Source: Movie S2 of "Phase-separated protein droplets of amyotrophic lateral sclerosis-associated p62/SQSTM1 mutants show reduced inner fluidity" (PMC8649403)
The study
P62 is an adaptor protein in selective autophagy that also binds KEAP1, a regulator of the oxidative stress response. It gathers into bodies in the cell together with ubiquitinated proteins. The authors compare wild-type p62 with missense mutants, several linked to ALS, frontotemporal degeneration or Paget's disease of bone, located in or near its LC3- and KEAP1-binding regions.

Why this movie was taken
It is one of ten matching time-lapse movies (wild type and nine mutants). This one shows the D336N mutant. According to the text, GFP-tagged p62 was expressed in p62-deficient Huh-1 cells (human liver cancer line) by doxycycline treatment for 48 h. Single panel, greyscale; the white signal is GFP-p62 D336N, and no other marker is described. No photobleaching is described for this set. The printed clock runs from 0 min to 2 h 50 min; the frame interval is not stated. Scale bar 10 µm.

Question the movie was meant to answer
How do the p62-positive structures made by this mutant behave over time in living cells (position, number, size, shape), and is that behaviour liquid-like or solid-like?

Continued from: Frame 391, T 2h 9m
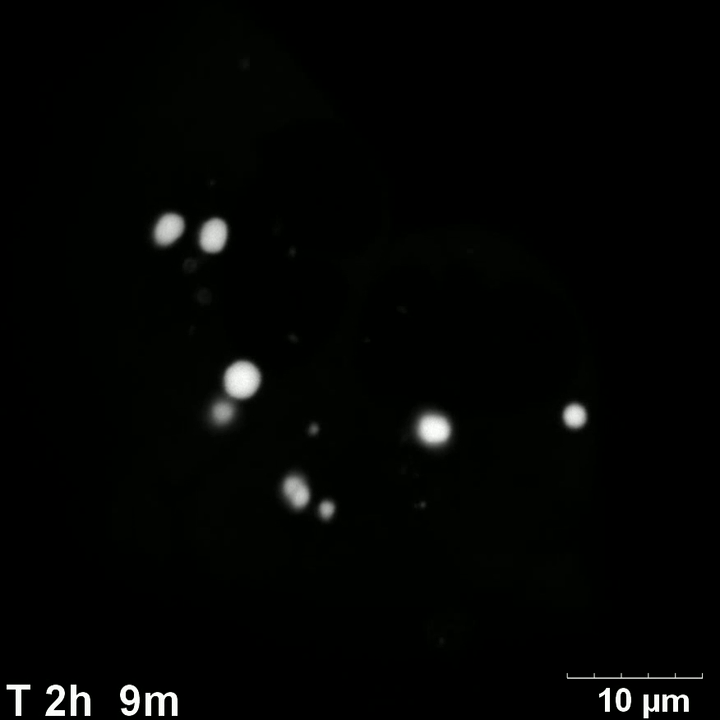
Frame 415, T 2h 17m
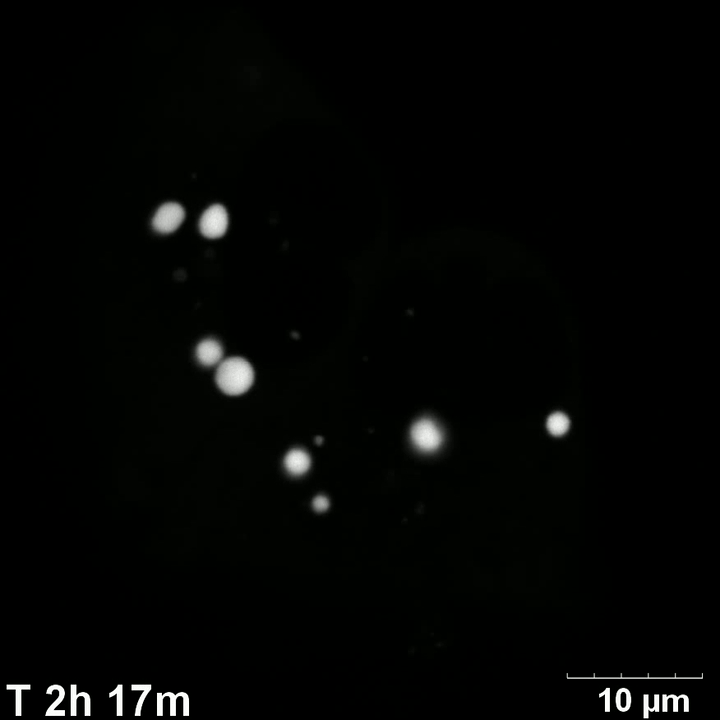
The second fusion candidate resolves into a single round body, so p62 D336N probably can coalesce and round up like a liquid. The two bodies below the pair keep a visible notch until about 2 h 12 min, blur into a core with a halo at 2 h 13 min, then appear as a smooth, even sphere about 2 µm across. That size fits their combined volume. Because the decisive step was out of focus, one body turning behind the other is not excluded; lasting unity would strengthen fusion.

The long-standing pair behaves differently. Its smaller body swings about 90° around the larger between 2 h 11 and 2 h 12 min, meets its edge by 2 h 15 min, parts to about 3.3 µm, and returns. Both stay round, so contact alone does not ensure merging; surface barriers or variable stiffness could explain this.

The row remains oval. The far-end couple forms one bright, even, nearly round outline about 2.3 µm across until 2 h 16 min, slightly larger than its bigger partner alone had been, as a merged drop would be. It then dims into an off-centre halo, so its interior is still not settled.

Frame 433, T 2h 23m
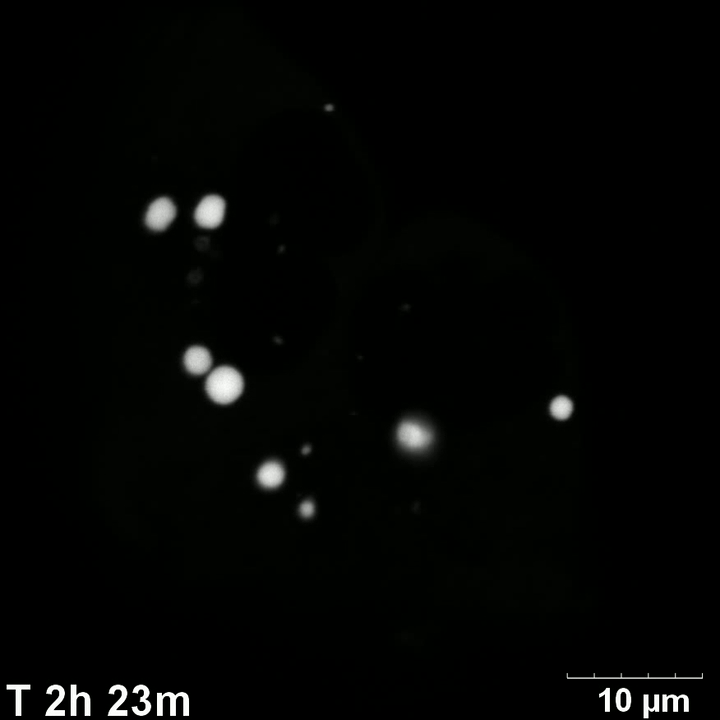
The second fusion candidate holds as one p62 D336N body. It stays single and nearly round, about 2 µm across, through six more minutes in and near focus, which strengthens coalescence over one body hidden behind another.

The long-standing pair again refuses to merge under a fairer test. The smaller body swings about 60° around the larger by 2 h 18 min, then gradually returns, with centres always 2.5–2.9 µm apart, roughly the sum of their radii. For most of this time both outlines are sharp and round, with no neck and no flattening where they meet. That free rolling suggests little adhesion and probably a surface layer or thin cytoplasmic film between them, rather than solidity of both.

The row stays oval and opens slightly, from about 3.3 to 3.6 µm, so its shape is not caused by mutual pressing. The far-end couple looks lobed again, making complete mixing there less likely. Near the row, tiny p62 specks shift several micrometres within a minute, possibly by motor transport, if they are the same specks.

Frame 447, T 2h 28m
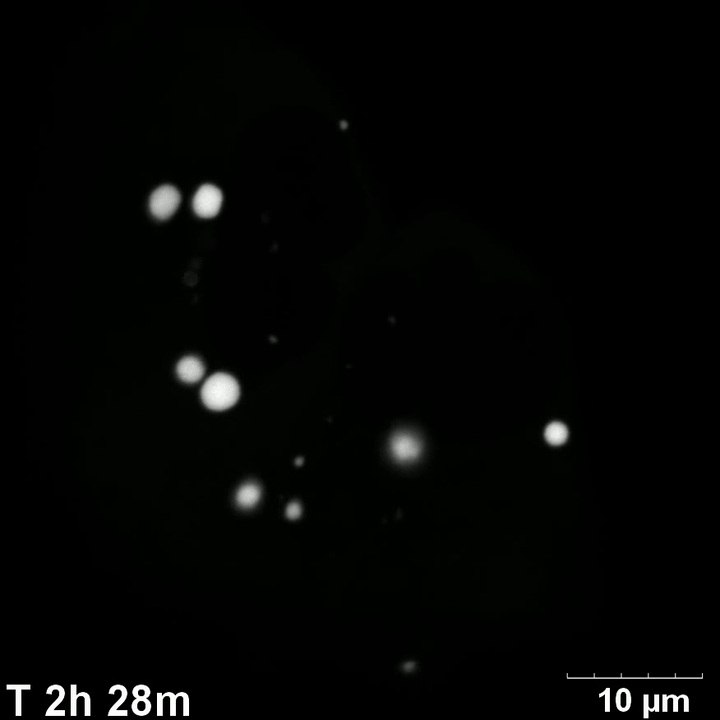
The p62 D336N bodies again roll and drift without a new merger, so close approach remains a poor predictor of coalescence. In the long-standing pair, the centres open slightly to about 3.0 µm at 2 h 24 min. The smaller body then swings some 30° around the larger by 2 h 26 min and partly returns, at 2.6–2.8 µm. Both stay round with no neck, which again fits weak adhesion or a separating film.

The second fusion product stays single and round while moving about 2 µm, then blurs in the last frame into a slightly elongated core and halo. It is probably leaving focus, but until it refocuses, a hidden second body is not fully excluded. The far-end couple, notched at 2 h 25 min, becomes more compact without clear mixing.

The row closes from about 3.6 to 3.2 µm yet stays oval, so its shape does not follow spacing. A faint p62 smudge well below the others sharpens into a small focus, more likely entering the focal plane than newly assembled.

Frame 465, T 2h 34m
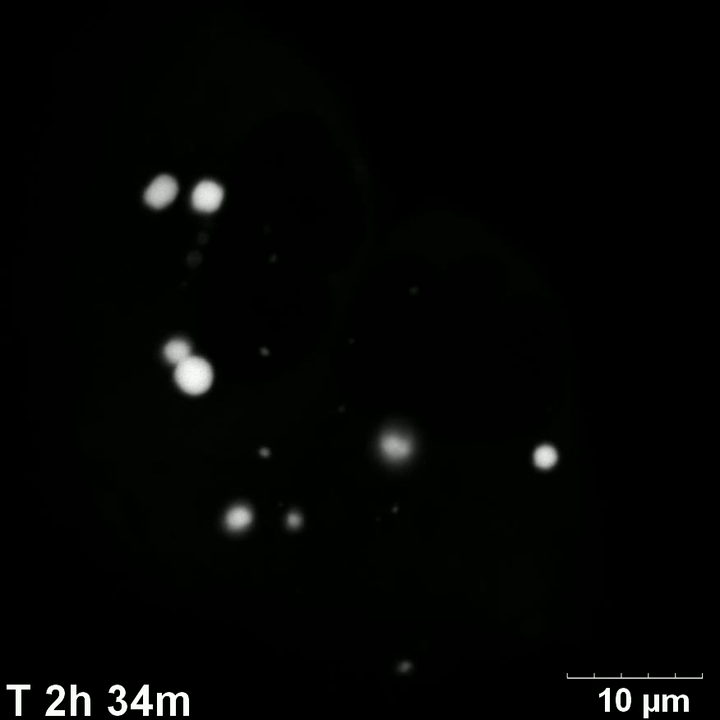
The long-standing pair of p62 D336N bodies again comes together without mixing. Its centres open to about 3.0 µm at 2 h 31 min, then close steadily to roughly 2.1 µm. That is slightly less than the sum of their radii, yet the larger stays round and the smaller blurs at its edge, so they probably lie partly at different depths.

The second fusion product remains single, but it becomes elongated, up to 1.2 times as long as wide, from about 2 h 30 min. My view that it had settled into a round drop was too firm: squeezing, turning of a flattened body or a hidden second body would each fit. The far-end couple ends dented and two-lobed, more than an hour after its outlines merged. Since it was even and nearly round about twenty minutes ago, these lobes need not be the two original bodies; a merged body indented by a neighbour, seen from another side, fits as well as stalled partners.

In the row, the right body becomes rounder while the left stays oval, as their spacing grows to about 3.5 µm. Shape relaxation thus seems to differ between bodies, although rotation could contribute. The dimming small foci probably reflect changes in depth.

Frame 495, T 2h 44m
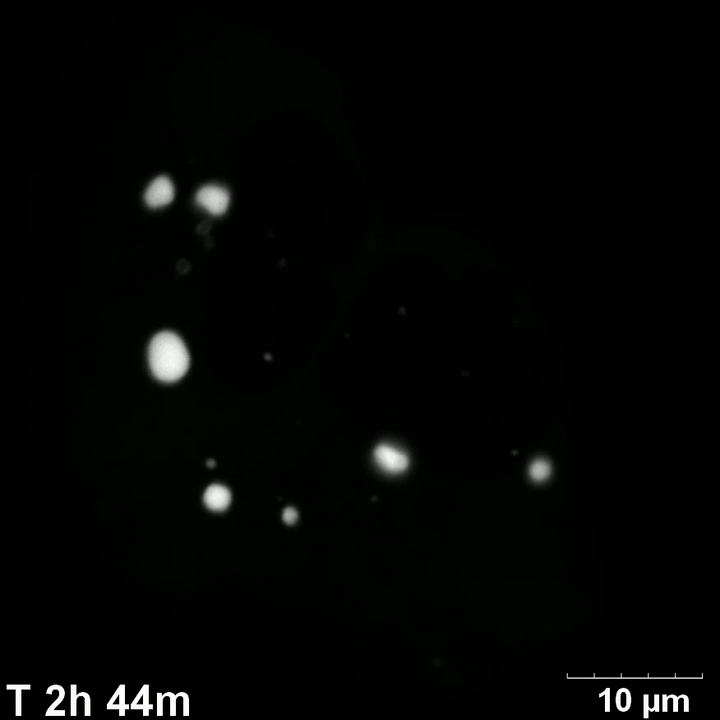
The long-standing pair of p62 D336N bodies finally fuses, the clearest evidence yet that this mutant's bodies are liquid-like, though slow to flow. The smaller body comes up against the larger by 2 h 36 min, and their notch fills to a shoulder by 2 h 39 min and a pear by 2 h 41 min. By 2 h 44 min one smooth, even oval of about 2.9 × 3.7 µm remains, roughly matching their combined volume and still shortening. Surface tension probably drives this, resisted by a viscous p62–ubiquitin network. The earlier failures therefore probably reflect a removable barrier or missing direct contact rather than solid bodies.

The second fusion product refocuses as a single round body, making a hidden partner less likely and its elongation temporary. The far-end couple sharpens into one lobed body with small dim spots inside. At about 1.7–1.9 µm it is narrower than its larger partner once was, about 2.1 µm, so material has probably been rearranged, and trapped or indenting material could hold it out of round. In the row, the rounder body becomes irregular again as spacing grows to nearly 4 µm, which weakens my reading of lasting relaxation.

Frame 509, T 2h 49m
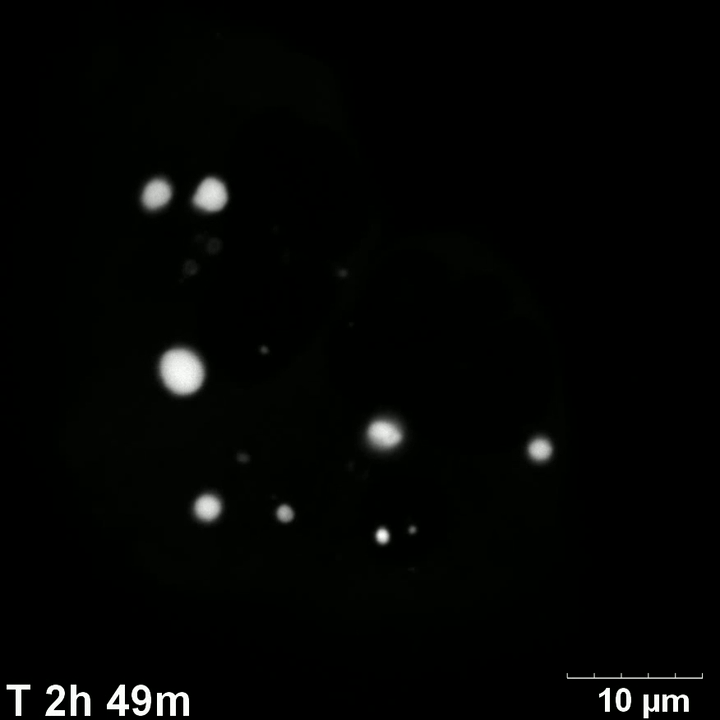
The long-standing pair's fusion product goes on rounding, strengthening the case that D336N bodies behave as slow liquids. Its length falls from about 1.3 to 1.15 times its width, from 2.9 × 3.7 to 3.0 × 3.4 µm, staying smooth and without obvious loss of p62. Some 13 minutes after the outlines met it is still slightly oval. That pace, with elongation decaying over roughly ten minutes, fits surface tension working against a viscous p62–ubiquitin network, although turning could contribute.

The second fusion product also stays single and round. The row's bodies remain off-round as their spacing edges up to about 4 µm, and the far-end body looks more compact but still uneven, so squeezing, trapped material or stiffer material could persist locally.

A bright body about 1 µm across and a fainter companion appear near the cell periphery at 2 h 46 min and move about 7.5 µm inward toward the arc. Nearly 5 µm of that takes half a minute, about 0.16 µm/s, fast enough to suggest motor-driven transport. Their abrupt appearance, where peripheral foci had already come in and out of view, favours entry into focus over new assembly. Overall, the mutant can coalesce and relax, but not at every encounter; molecular exchange within the bodies was not measured.

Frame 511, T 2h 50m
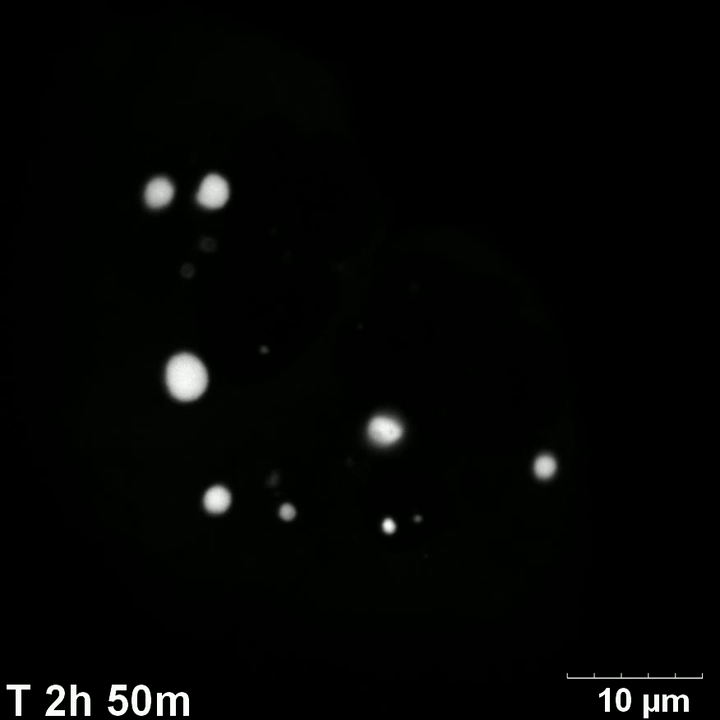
The p62 D336N bodies stay soft and jostled, with no new fusion or division in this last minute. The long-standing pair's fusion product shifts about 0.5 µm and its long axis turns, while its length stays about 1.15 times its width. It is therefore neither visibly rounding nor lengthening over so short a time, as expected for a body that relaxes over many minutes.

The second fusion product stays single and round while moving about 1 µm. The right-hand body travels roughly 1.3 µm in nearly the opposite sense, so movement is partly local. The far-end body remains uneven, and the row stays about 4 µm apart.

Since the start, eleven prominent bodies have become seven outlines, through three apparent coalescences plus the far-end couple, which is probably merged; the small bright newcomer makes eight. D336N thus retains slow liquid-like behaviour, probably because PB1–UBA assembly is intact. Even ordinary p62 bodies in Huh-1 cells fuse only occasionally and exchange p62 so slowly that they have been called gels (PMC7782522), so slowness alone does not mark the mutant. Effects on LC3 binding and autophagic clearance remain untested here.

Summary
P62 D336N is the only p62 in these p62-deficient cells. From other work, p62 forms condensates when PB1 filaments are crosslinked by UBA-bound ubiquitin chains, which recruit KEAP1 and are cleared through LC3. Here eleven prominent bodies, 1.1–2.5 µm wide, are present at 0 min in cytoplasm around two dark ovals, probably nuclei. They are carried about, and some leave and re-enter focus. For most of the movie they meet and part unmerged: the long-standing pair repeatedly rolls, swings out and returns. The far-end couple merges into one outline, out of focus, by about 1 h 20 min and never reseparates. The row's small companion fuses with its neighbour at 1 h 27–1 h 37 min. Two lower bodies probably merge at 2 h 9–2 h 17 min, the decisive step out of focus. The pair fuses at 2 h 36–2 h 44 min and rounds slowly: length over width falls from 1.5 (2 h 39 min) to 1.3 (2 h 44 min), 1.15 (2 h 49 min) and 1.08 (2 h 59 min). Seven original outlines remain, plus a small body that moves in from the periphery at 2 h 46 min. No division or clear degradation is seen.

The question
Largely answered for shape and number. The bodies move continually, fall in number and gain size mainly through coalescence, and are mostly round. This favours a slow, viscous or gel-like liquid over a solid. The best evidence is the pair: two spheres at 2 h 23 min, shoulder and pear at 2 h 39–2 h 41 min, smooth oval at 2 h 44 min, nearly round by 2 h 59 min, with elongation decaying over roughly 8–11 min in a 3 µm body. The row's fusion supports it. The wild-type sister movie also shows fusion with notches that fill over 10–20 min, and bodies that stay off-round, so at this scale the mutant does not look plainly different; one field of each cannot rank them. In this mutant's sister photobleaching movie, a bleached hole inside one body largely fills within about 3 min, so molecules move inside. The same group reports reduced inner fluidity in disease-related mutants of this region (PMC11864674), a difference this movie cannot measure.

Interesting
Fusion seems gated. The pair met for over two hours, then merged within minutes. A surface layer, cytoplasmic film or membrane may have to give way first. Moderately sure of the delay, since depth is unknown; unsure of the cause. Fast three-dimensional imaging with membrane, LC3 and KEAP1 markers, then correlative electron microscopy, would test it.

Shape recovery varies within one field. The pair's product rounds steadily, the row's fusion product shortens, lengthens and at 2 h 53–2 h 59 min carries a small knob, and the far-end body, even and round at 2 h 12–2 h 16 min, later turns lobed with dim spots inside. Tilting, outside squeezing, trapped material or ageing could explain this. The outlines are fairly certain, the cause is not. Half-bleaching individual bodies, before and after cytoskeletal disruption, would separate these.

Faint p62 rings about 1 µm wide recur near the row from about 9 min, with two present at 2 h 23 and 2 h 50 min. They might be p62-coated lysosomes, damaged organelles or hollow condensates. The rings are likely real; their identity is a guess. Co-imaging LAMP1, galectin-3, LC3 and mitochondrial markers would help.

